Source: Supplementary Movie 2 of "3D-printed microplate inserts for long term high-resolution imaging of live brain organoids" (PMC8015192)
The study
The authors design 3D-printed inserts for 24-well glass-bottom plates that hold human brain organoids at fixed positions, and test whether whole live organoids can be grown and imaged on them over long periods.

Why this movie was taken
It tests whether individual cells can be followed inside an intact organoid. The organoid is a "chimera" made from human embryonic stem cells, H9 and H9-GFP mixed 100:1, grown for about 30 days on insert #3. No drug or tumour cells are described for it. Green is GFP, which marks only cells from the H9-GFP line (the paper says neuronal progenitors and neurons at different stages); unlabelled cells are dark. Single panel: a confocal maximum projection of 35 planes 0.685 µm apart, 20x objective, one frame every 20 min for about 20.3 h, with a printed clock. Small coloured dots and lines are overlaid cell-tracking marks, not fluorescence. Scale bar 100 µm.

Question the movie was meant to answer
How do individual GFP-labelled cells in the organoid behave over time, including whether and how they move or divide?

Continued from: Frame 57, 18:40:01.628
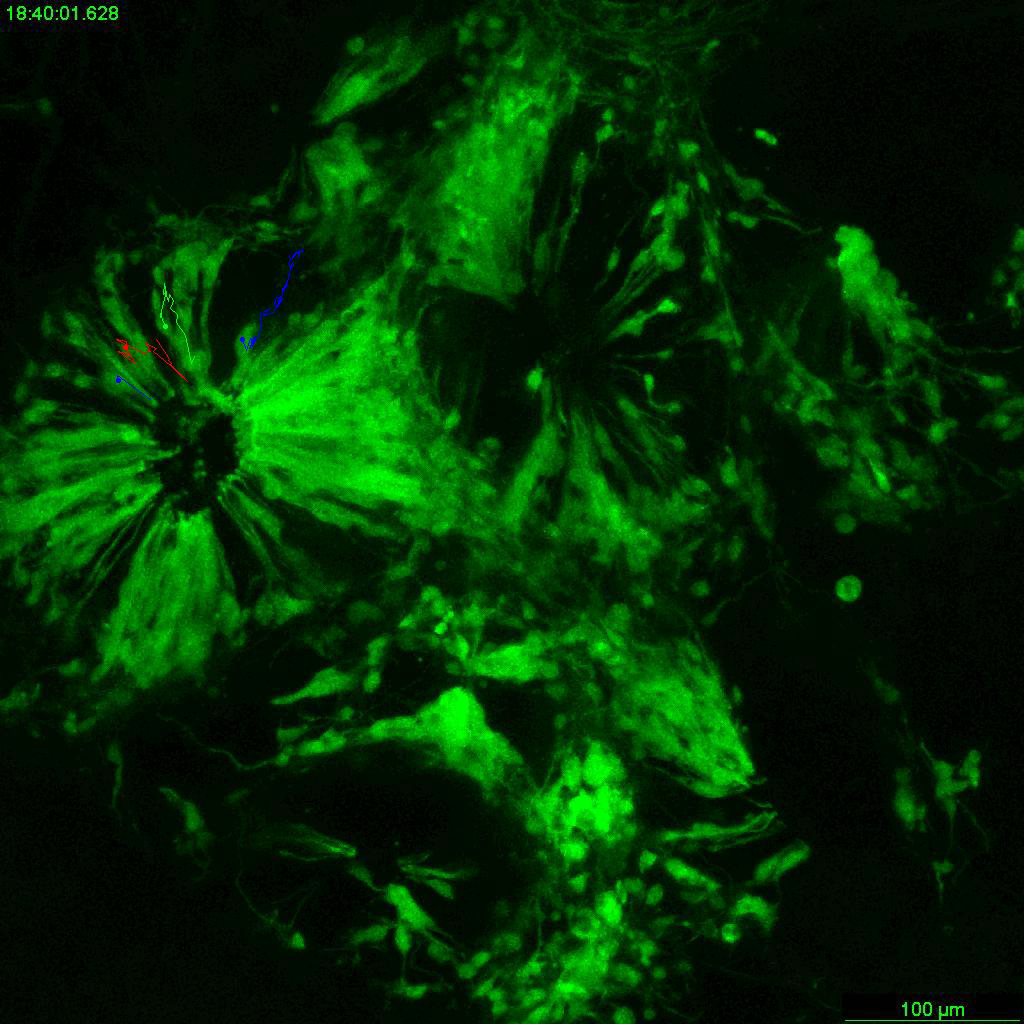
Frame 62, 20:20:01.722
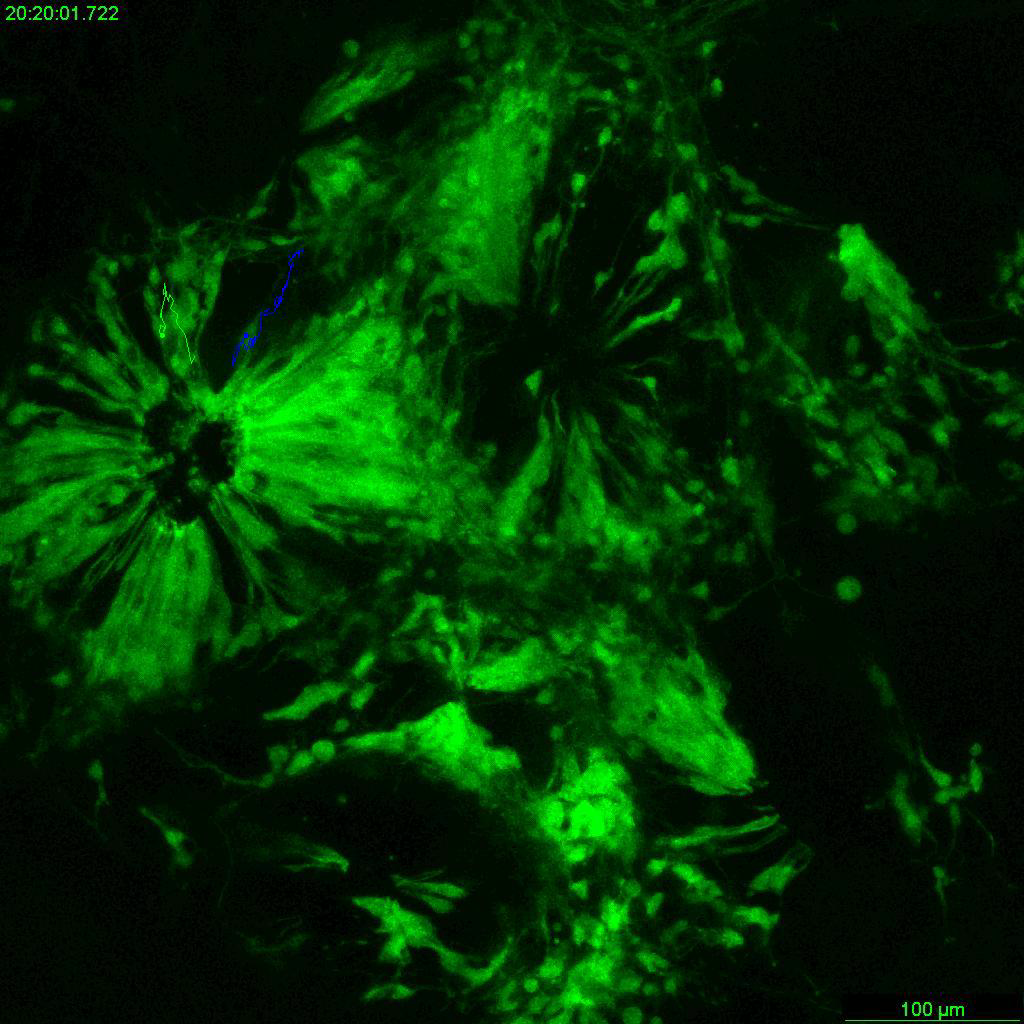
A progenitor in the large rosette rounds and turns back before its marker reaches the lumen. The inward-moving cell followed since the start resumes its approach, gaining about 15 µm by 19:20, most of it in the first 20 minutes. At 19:00–19:20 its body is brighter and rounded, as in mitosis, and by 20:20 it has moved about 18 µm basally. It turned roughly 20 µm from the lumen as projected, so it may have divided away from the surface, or the apical surface may curve beneath it out of plane. No daughters are resolved and the track does not branch; a marker slipping between neighbours is also possible.

Of its neighbours, one moves about 14 µm outward before its track ends at 19:40, while the remaining sister scored from the 13:40 division barely exceeds drift, again arguing against whole-wall flow.

Around 20:00 labelled bodies beside the lumen swell into rounded lobes and narrow again by 20:20, too briefly sampled to call divisions. After 20 hours the rosette keeps its radial architecture despite this traffic. The isolated sphere still does not divide. Shuttling is well supported here; division is strongly suggested by rounding and branching tracks, but not resolved as separating daughters.

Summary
The organoid's neural rosettes keep a radial, pseudostratified architecture for 20 hours while cell bodies move along their columns. In such epithelia, progenitors normally carry their nuclei to the lumen for mitosis and outward again for DNA replication. The large rosette's wall behaves this way. One cell visits the lumen and runs about 50 µm outward, mostly between 0:40 and 1:40; another travels about 33 µm to the lumen from 8:00 to 9:00, rounds, and nearly regains its starting depth by 9:40. A cell marked from 3:40 takes over nine hours to approach, rounds near the lumen at 13:00–13:20, and continues as two tracks that end about 40–45 µm away by 16:00. Several tracked cells round at or near the lumen for one or two frames just before moving basally, and neighbours sharing an apical site take turns. Neighbours also pause or move oppositely, so cell-specific control is more likely than whole-wall flow. Active transport and apical crowding probably both contribute. Outside the rosettes, cells with thin processes change shape and position, but their identity is unknown.

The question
Largely. The movie shows clearly that individual labelled cells can be followed and that they move along the apical-basal axis in both directions, in bursts separated by pauses. The round trip from 8:00 to 9:40 and the slow approach and fast return ending at 16:00 show this best. Division is strongly suggested: tracked cells round at the lumen at 4:40, 9:00, 12:40, 13:00 and 16:00, then leave, and the tracking marks branch in two after 5:00 and 13:20. Still, the image itself never cleanly separates two daughters. Migration out of the wall and neuronal differentiation are not established. Sampling every 20 minutes, projection of depth, crowded cytoplasmic label and rosette drift limit the tracks, which also cover few cells.

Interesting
Several apical departures are fast at first, then slow, whereas approaches can halt for hours and end in a burst. In embryonic brain, a quick first step is helped by recoil of crowded subapical tissue (PMC5931692), and in zebrafish retina brief directed apical runs precede mitosis and actomyosin drives most nuclear movement (PMC2791877). The pattern here fits both; moderate confidence. Nuclear and cell-cycle reporters, imaged every few minutes with myosin or dynein inhibition, would test it.

One cell rounds and turns back about 20 µm from the lumen near 19:20, and one of two scored sisters doubles back inward hours after leaving. The first may have divided away from the surface, or the apical surface may curve out of plane; a tracking error is possible. Low confidence. Sparse nuclear label, three-dimensional tracking and later TBR2 or doublecortin staining would help.

Labelled cells fill large wedges although only about one founder in a hundred carried GFP. Clonal expansion, founder clumping, a growth advantage or choice of field could explain this. The enrichment is clear here, its cause uncertain. Multicolour barcoded founders and whole-organoid counts over time would separate these.

